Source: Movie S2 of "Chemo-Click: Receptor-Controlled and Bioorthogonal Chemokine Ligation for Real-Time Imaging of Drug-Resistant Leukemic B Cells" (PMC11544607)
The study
The authors attach a tetrazine-quenched BODIPY dye, or its reaction partner BCN, to the human chemokines CXCL13 and CXCL10. They test whether these conjugates can be used to image cancerous human B cells according to the chemokine receptors the cells carry.

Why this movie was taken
It tests one dye-labelled chemokine with free, untargeted BCN in live cells. The cells are Raji, a human B-cell lymphoma line that expresses CXCR5, the receptor for CXCL13. They were incubated with the CXCL13-dye conjugate hCXCL13-5 (500 nM, green), whose dye is designed to be quenched until its tetrazine reacts; BCN (50 µM, 100 equivalents) was then added. Red is the nuclear stain DRAQ5 (5 µM). Single-panel confocal time-lapse; the printed clock runs from 0 to about 2 min 46 s. The exact moment of BCN addition relative to the first frame is not stated. Scale bar 10 µm.

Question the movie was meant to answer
Does the green signal of the labelled chemokine change in live Raji cells when BCN is supplied, and if so, when and where?

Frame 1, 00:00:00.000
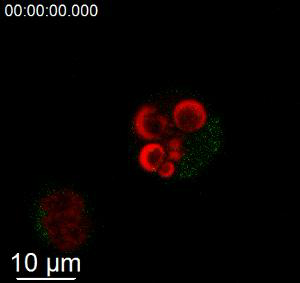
Two Raji lymphoma cells hold a labelled chemokine whose dye is still almost dark. CXCL13 normally guides B cells into lymphoid follicles by binding CXCR5, a G-protein-coupled receptor; in other work, chemokine-bound receptors of this class are often internalised, carrying ligand into endosomes. Here CXCL13 carries a BODIPY quenched by its tetrazine. BCN, a small strained alkyne, should consume the tetrazine by cycloaddition and release the fluorescence, so a rise would report reaction with chemokine already on or in the cell, not new binding.

At the start, hCXCL13-5 gives only a faint, grainy signal in the cytoplasm beside each nucleus, with no clear membrane ring or bright vesicles. This could be incomplete quenching, autofluorescence or the first reaction, since the time of BCN addition is unknown.

The two cells differ in health. The lower one has a single, dimly DRAQ5-stained nucleus with textured chromatin, as expected of a living interphase cell. The central one has its DNA packed into separate, intensely stained spheres with rims and crescents, the typical look of apoptosis. Its membrane may be altered and might admit probe without CXCR5, so the intact cell is the better test of receptor-dependent labelling.

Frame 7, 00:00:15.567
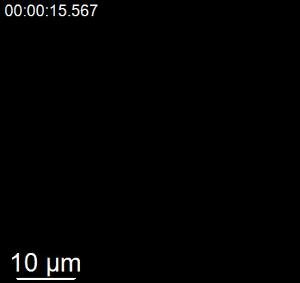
Neither cell shows the dye switching on during the first 13 seconds: hCXCL13-5 stays a faint cytoplasmic haze, varying only within its grain, with no membrane ring or vesicles emerging. With a 100-fold excess of BCN, ongoing cycloaddition should probably give a steady rise, so this stretch looks more like a pre-BCN baseline, from residual unquenched dye or autofluorescence. That makes the "first reaction" reading in my earlier note less likely, though a slow reaction or slow BCN entry would also look flat.

The healthy nucleus keeps its chromatin texture and the apoptotic cell keeps its separate DNA spheres in the same arrangement, as expected, since nuclear breakdown takes many minutes. By 15.6 s, chemokine and DRAQ5 signals are both gone from both cells. DNA cannot lose its stain everywhere within 2.6 s, so imaging was interrupted, possibly to add BCN; two companion movies with a BCN-carrying chemokine black out briefly in a similar way before their signal appears. The blank says nothing about quenching or cell loss.

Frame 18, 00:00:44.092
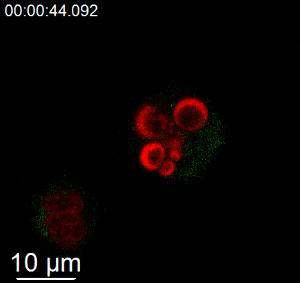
The same two Raji cells are back with their chemokine dye still mostly quenched, so no clear turn-on has happened by 44 s. Nothing can be read from the cells through 41.5 s. The unchanged DRAQ5 pattern of separate, rimmed DNA spheres in the apoptotic cell supports an interruption of imaging rather than loss of stain or cells.

hCXCL13-5 again gives only a grainy haze, as strong as before the gap, beside the DNA spheres in the apoptotic cell and as a thin cap beside the healthy nucleus, without a membrane ring or bright vesicles. If BCN was added during the gap, the lag is plausible: BCN must mix and reach the chemokine, and at 50 µM its reaction with a tetrazine can take from seconds to minutes, depending on the tetrazine. Addition later, or no reaction, would look the same so far.

The healthy nucleus appears notched into two lobes in this plane, probably one indented nucleus, though two touching nuclei cannot be excluded.

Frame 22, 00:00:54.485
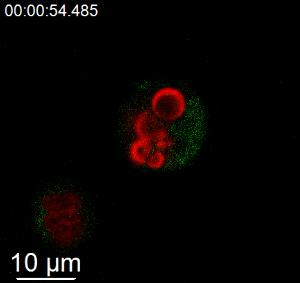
HCXCL13-5 may be starting to switch on in the apoptotic cell: its cytoplasmic haze stays near baseline to about 49 s, then strengthens stepwise, roughly doubling in the crescent beside the DNA spheres by 54 s and showing faintly on the opposite side of the cell. If BCN is now consuming the tetrazine, this would be the first unquenching. The signal is diffuse, without a membrane ring or vesicles, so it does not look like chemokine held on surface CXCR5; probe that entered through a compromised membrane is a plausible guess.

The cell is also moving, however. It shifts about 4 µm while its neighbour stays put, and its DNA spheres change relative position, one fading and partly returning as the optical section changes. A loosely attached cell is probably rolling, perhaps in residual flow, so a thicker slice of cytoplasm could explain part of the gain.

The intact cell provides the check: its thin cytoplasmic haze has not clearly brightened. General turn-on of receptor-bound chemokine is therefore not yet shown.

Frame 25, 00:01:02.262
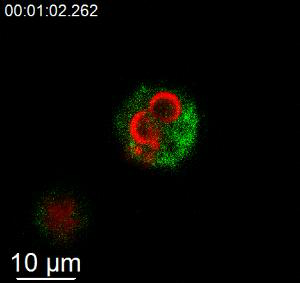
The labelled chemokine is now clearly switching on in the apoptotic cell. Over about 8 s hCXCL13-5 brightens at every step, strongest in the broad cytoplasmic crescent and more weakly around the far side of the DNA spheres. The crescent barely widens and the largest sphere keeps its DRAQ5 rim, so a thicker slice of cytoplasm cannot easily explain the gain. A steady rise over seconds fits BCN in excess consuming the tetrazine, and suggests that BCN reaches probe inside the cell.

The signal is patchy, largely excluded from the DNA spheres, and still forms no membrane ring. It therefore reports chemokine inside the cell, whether internalised or leaked in.

The healthy cell's haze remains faint, but its total signal roughly doubles and spreads from a cap on one side to surround more of the nucleus. Its nuclear profile shrinks by about a third and loses its notches while small DNA spheres fade next door, so the focal plane has probably shifted through both cells. New cytoplasm in the section could explain part of the healthy cell's gain, and a first weak turn-on could explain the rest. My earlier rolling explanation is therefore incomplete.

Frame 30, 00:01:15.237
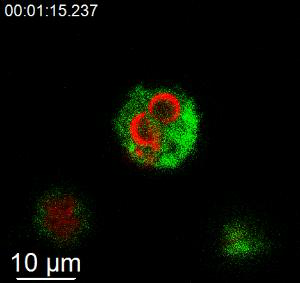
The apoptotic cell keeps unquenching its chemokine. hCXCL13-5 brightens through most of this interval, both in the already strong cytoplasmic crescent and in the weaker region across the DNA spheres. Those spheres hold their arrangement, so movement explains little of the gain, and continuing reaction with BCN remains the best reading. The gains get smaller after about 70 s; very little of the cell reaches the top of the display range, so the slowing is probably real, as expected when the tetrazine runs low. A rounded body in the cytoplasm stays dark, probably a vacuole that excludes probe.

The healthy cell now responds too. Its perinuclear haze nearly doubles over these 13 s while its nuclear profile hardly changes size, so a new section is unlikely to be the main cause. It is still about a tenth as bright in total as its neighbour and shows no membrane ring, but a dying cell is evidently not required for turn-on.

A third cell enters from about 67 s, already carrying diffuse signal with only traces of DRAQ5. It travels at roughly 1 µm/s, several times faster than lymphocytes usually crawl, so it is probably drifting in residual flow. Its earlier signal and health are unknown.

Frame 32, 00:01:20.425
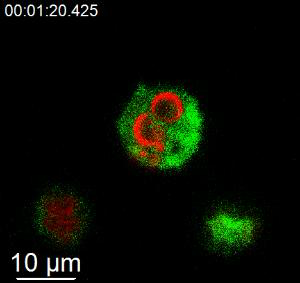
The newcomer now carries strongly unquenched chemokine in its cytoplasm. Its hCXCL13-5 signal rises sharply over 5 s, changing from a split haze to a central band and then a broad, irregular mass. The cell also travels about 3 µm in that time, and a pattern reshaped this quickly suggests that it is rolling or settling through the optical section. New cytoplasm entering focus probably explains much of the gain, with continuing BCN reaction a possible contributor. Only traces of DRAQ5 appear, so its nucleus probably lies mostly outside this plane and its health still cannot be judged.

In the apoptotic cell, the total rises by only a few percent: the crescent has nearly levelled off while the weaker cytoplasm on the far side of the DNA spheres fills in slightly. This fits a reaction running out of quenched probe.

The healthy cell's haze levels off at the same time, several times above its starting level. Two neighbours stopping together fits one shared supply of BCN finishing its work in both. Their very different brightness then probably reflects how much probe each holds, or which depth is sampled, more than the speed of BCN entry.

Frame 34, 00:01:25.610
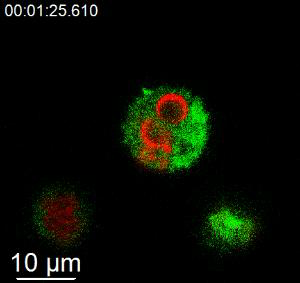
The apoptotic cell's chemokine dye has nearly stopped brightening. hCXCL13-5 in the cytoplasmic crescent stays about as strong over these 5 s, with signal slightly more even around the vacuole, so most accessible tetrazine has probably reacted.

The cell moves about 1 µm and seems to tilt: the lower DNA sphere loses part of its DRAQ5 rim and the small fragments below it blur together, while the upper sphere stays sharp. Changes this fast and local suggest a new optical section rather than DNA breakdown. A small spot of chemokine also becomes compact and bright at the cell edge, probably a bleb or surface-attached material turning into focus; one spot is not a CXCR5-like membrane ring.

The newcomer has almost stopped drifting, and its signal no longer climbs. That supports movement into focus as the main cause of its earlier jump. The healthy cell's haze holds its raised level without further gain. It has turned on weakly, but with no receptor block or BCN-free cell here, dependence on CXCR5 is unproven.

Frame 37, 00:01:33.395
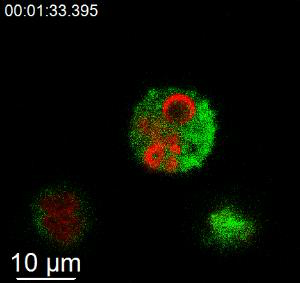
The apoptotic cell's chemokine dye stays on a plateau while the cell keeps turning through the optical section. hCXCL13-5 in the cytoplasmic crescent neither brightens nor fades clearly over 8 s, although the cell shifts by about 1 µm. The vacuole stays dark. This fits nearly complete reaction of accessible tetrazine.

The lower large DNA sphere loses its DRAQ5 rim stepwise and fades to a haze, while smaller fragments below it sharpen, one into a thick-walled ring. The upper sphere hardly changes. The cell is also moving back toward where it lay before the turn-on, and its fragments are regaining much of that earlier arrangement, so it is probably tilting back rather than breaking up its DNA further. The edge spot softens too, as expected of a small bleb or attached particle leaving focus.

The newcomer stays put without brightening. The healthy nucleus shows its notched profile again, so its section is returning as well, yet its perinuclear chemokine haze keeps the raised level. That makes a true weak turn-on there more likely than a focus effect; its dependence on CXCR5 is still unproven.

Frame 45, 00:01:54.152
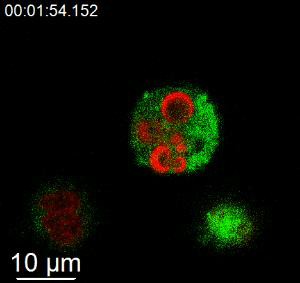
The apoptotic cell has stopped gaining chemokine signal and begins to lose a little. hCXCL13-5 in its cytoplasmic crescent slips by roughly a tenth over 20 s while its DNA shells stay brightly stained with DRAQ5. With little quenched tetrazine left to react, slow loss is no longer offset; photobleaching of BODIPY is a reasonable guess, since the healthy cell's haze declines by a similar fraction, but a slow focus drift could contribute.

Its DNA fragments gradually open: the lower thick ring becomes a hollow, C-shaped shell, its small neighbour follows, and a faint fragment at the cell's far side broadens into a cap. The vacuole widens and sharpens too. Because separate bodies enlarge together, the section is probably moving toward their middles, and the set now resembles the arrangement before the turn-on. The shells show chromatin packed against one side of each fragment, a pattern known from apoptosis.

The newcomer stays in place but fills out into a rounder mass, about a fifth brighter, with DRAQ5 traces at its edges. It may be settling into focus or still reacting; its signal had not fully levelled off, as I suggested earlier.

The healthy cell keeps its notched nucleus and a perinuclear haze about three times its starting level, with no membrane ring.

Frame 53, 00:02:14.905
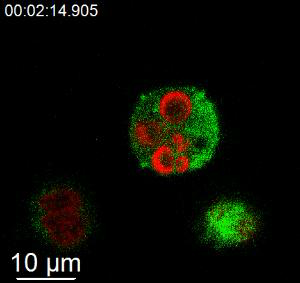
The apoptotic cell retains most of its switched-on chemokine, but the slow loss continues. hCXCL13-5 falls by a further 5–10% in the cytoplasmic crescent over 20 s, and no halo spreads into the medium. If its membrane leaks, the roughly 10-kDa conjugate is not escaping quickly, so it is probably bound or enclosed inside, and gradual bleaching remains the simpler guess. No renewed rise appears, as expected once accessible tetrazine is used up.

The far-side DNA fragment gradually resolves into a rounded body with DRAQ5 concentrated on one side, while the larger shells persist. This suggests slow drift through a stable set of fragments, not further breakup. Small chemokine spots at the cell margin become more distinct, possibly blebs or attached material, without forming a continuous membrane ring.

The newcomer broadens slightly, and weak DRAQ5 patches become clearer where chemokine signal is lower. Its nucleus is probably entering the section, supporting settling as the cause of its recent filling out; its health remains uncertain. The healthy cell's haze eases down slightly from its raised level. Its turn-on is weak but real, and its dependence on CXCR5 unproven.

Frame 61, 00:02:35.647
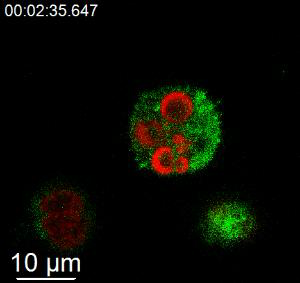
The apoptotic cell keeps losing chemokine signal slowly. hCXCL13-5 in the cytoplasmic crescent grows weaker and patchier, down by about 8% over these 20 s in a steady slide, while the DRAQ5-stained DNA shells stay bright. A focus change alone would probably alter both, so mild BODIPY photobleaching is the likeliest guess; slow escape of conjugate is possible, but no halo appears around the cell. With little quenched tetrazine left to react, such loss is no longer offset by new turn-on.

The newcomer changes more. After about 2 min 25 s its chemokine signal dims, its profile shrinks, and the DRAQ5 patch on one side fades with it. Losing both markers together, mostly within one 2.6-s step, suggests that the cell is moving out of the optical section, so my earlier view that its nucleus was settling into focus held only briefly.

The healthy cell keeps its weak perinuclear haze, still about three times its starting level although its nuclear profile is now nearly back to the size it had before the turn-on. A changed section therefore cannot account for all of its gain. It forms no membrane ring, and CXCR5 dependence remains unproven.

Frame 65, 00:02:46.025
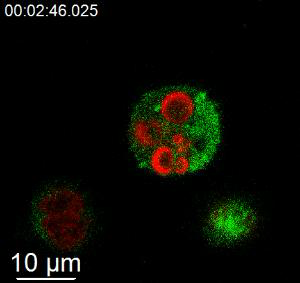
The system has settled: no cell shows further dye turn-on over the last 10 s. In the apoptotic cell, hCXCL13-5 stays bright and patchy in the cytoplasmic crescent and around the dark vacuole, and its slow decline continues at only a few percent. Since its peak near 86 s the cell has lost about a quarter of its chemokine signal while keeping its DRAQ5, which fits gradual photobleaching better than rapid escape. The DNA shells keep their arrangement, with only slight closing of the C-shaped one, probably a small focus shift. The newcomer nearly stops dimming, so it has probably paused in its drift out of the section.

Overall, the movie shows chemokine fluorescence rising about tenfold in the apoptotic cell's cytoplasmic crescent from about 52 to 80 s. The intact cell turns on over the same half minute, more weakly, to about four times its starting haze, and ends near three times. Both fit BCN consuming the tetrazine within tens of seconds, though BCN's timing is unknown and there is no BCN-free control here. The signal stays cytoplasmic and no cell forms a continuous membrane ring, so turn-on inside live cells is supported, but its dependence on CXCR5 is not shown.

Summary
CXCL13 carries a BODIPY quenched by its tetrazine, so fluorescence should rise when BCN consumes the tetrazine. From 0 to 13 s, two Raji cells show only a faint cytoplasmic haze. One has a single interphase nucleus; the other has DNA packed into separate spheres, typical of apoptosis. Imaging drops out from 15.6 to 41.5 s, possibly for BCN addition. At 44 s the chemokine is still as dark as before. In the apoptotic cell it strengthens from about 52 s, climbs steeply to about 75 s and peaks near 80–86 s, filling the cytoplasm largely outside the DNA spheres and a dark vacuole. It then loses about a quarter by the end, probably by bleaching. The intact cell brightens over the same half minute, from a thin cap to a haze around its nucleus about four times its starting level, still only about a tenth of its neighbour's total. A third cell drifts in from about 67 s, already labelled, and becomes bright by 80 s, largely by moving into focus. No cell forms a continuous membrane ring.

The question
Yes, the labelled-chemokine signal rises, between about 52 and 80 s, in the cytoplasm: strongly in the apoptotic cell and weakly in the intact one. Compare 0 and 54 s with 80 s. Focus alone cannot explain it: the apoptotic cell's DNA fragments at 0, 114 and 166 s show similar arrangements, and the intact nucleus regains nearly its earlier profile by 156 s with the haze still about three times brighter. This fits turn-on by BCN within tens of seconds, but the time of addition is unknown and no BCN-free control is shown. The movie does not show that turn-on depends on CXCR5, because no cell lacks the receptor or has it blocked.

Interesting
First, both cells turn on together but to very different levels. A shared time course suggests that BCN reaches both about equally fast and that the apoptotic cell simply holds more probe, perhaps through an altered membrane. The difference is clear, but the cause is a guess from very few cells. Annexin V, an impermeant viability dye, and CXCR5 blocking or knockout would test it.

Second, switched-on chemokine fills the cytoplasm diffusely instead of marking a membrane ring or distinct endosomes. In a companion movie, MCF-7 cells given the small dye without chemokine show a similar diffuse cytoplasmic turn-on, whereas in another, with BCN carried on CXCL10, spots appear at the cell margin over minutes. Here the conjugate may have leaked in, bound internal proteins, or been degraded to a dye fragment. I am fairly sure of the pattern, unsure of the cause. Endosome markers, uptake at 4 °C and gel analysis of recovered probe would help.

Third, turn-on nearly finishes in about 25 s. A half-time near 10 s at 50 µM BCN would imply roughly 1,000 M⁻¹ s⁻¹, if BCN inside matches the medium. Other BODIPY–tetrazines react with BCN at about 120 M⁻¹ s⁻¹, within a reported range of 2–4,000 for tetrazine ligations (PMC11077493), and some fluorogenic tetrazine dyes reach 1,100 (PMC10395273). The value is therefore plausible but high. BCN may concentrate inside cells, or mixing may have set the start. Timed BCN doses compared with kinetics in solution would separate entry from reaction.

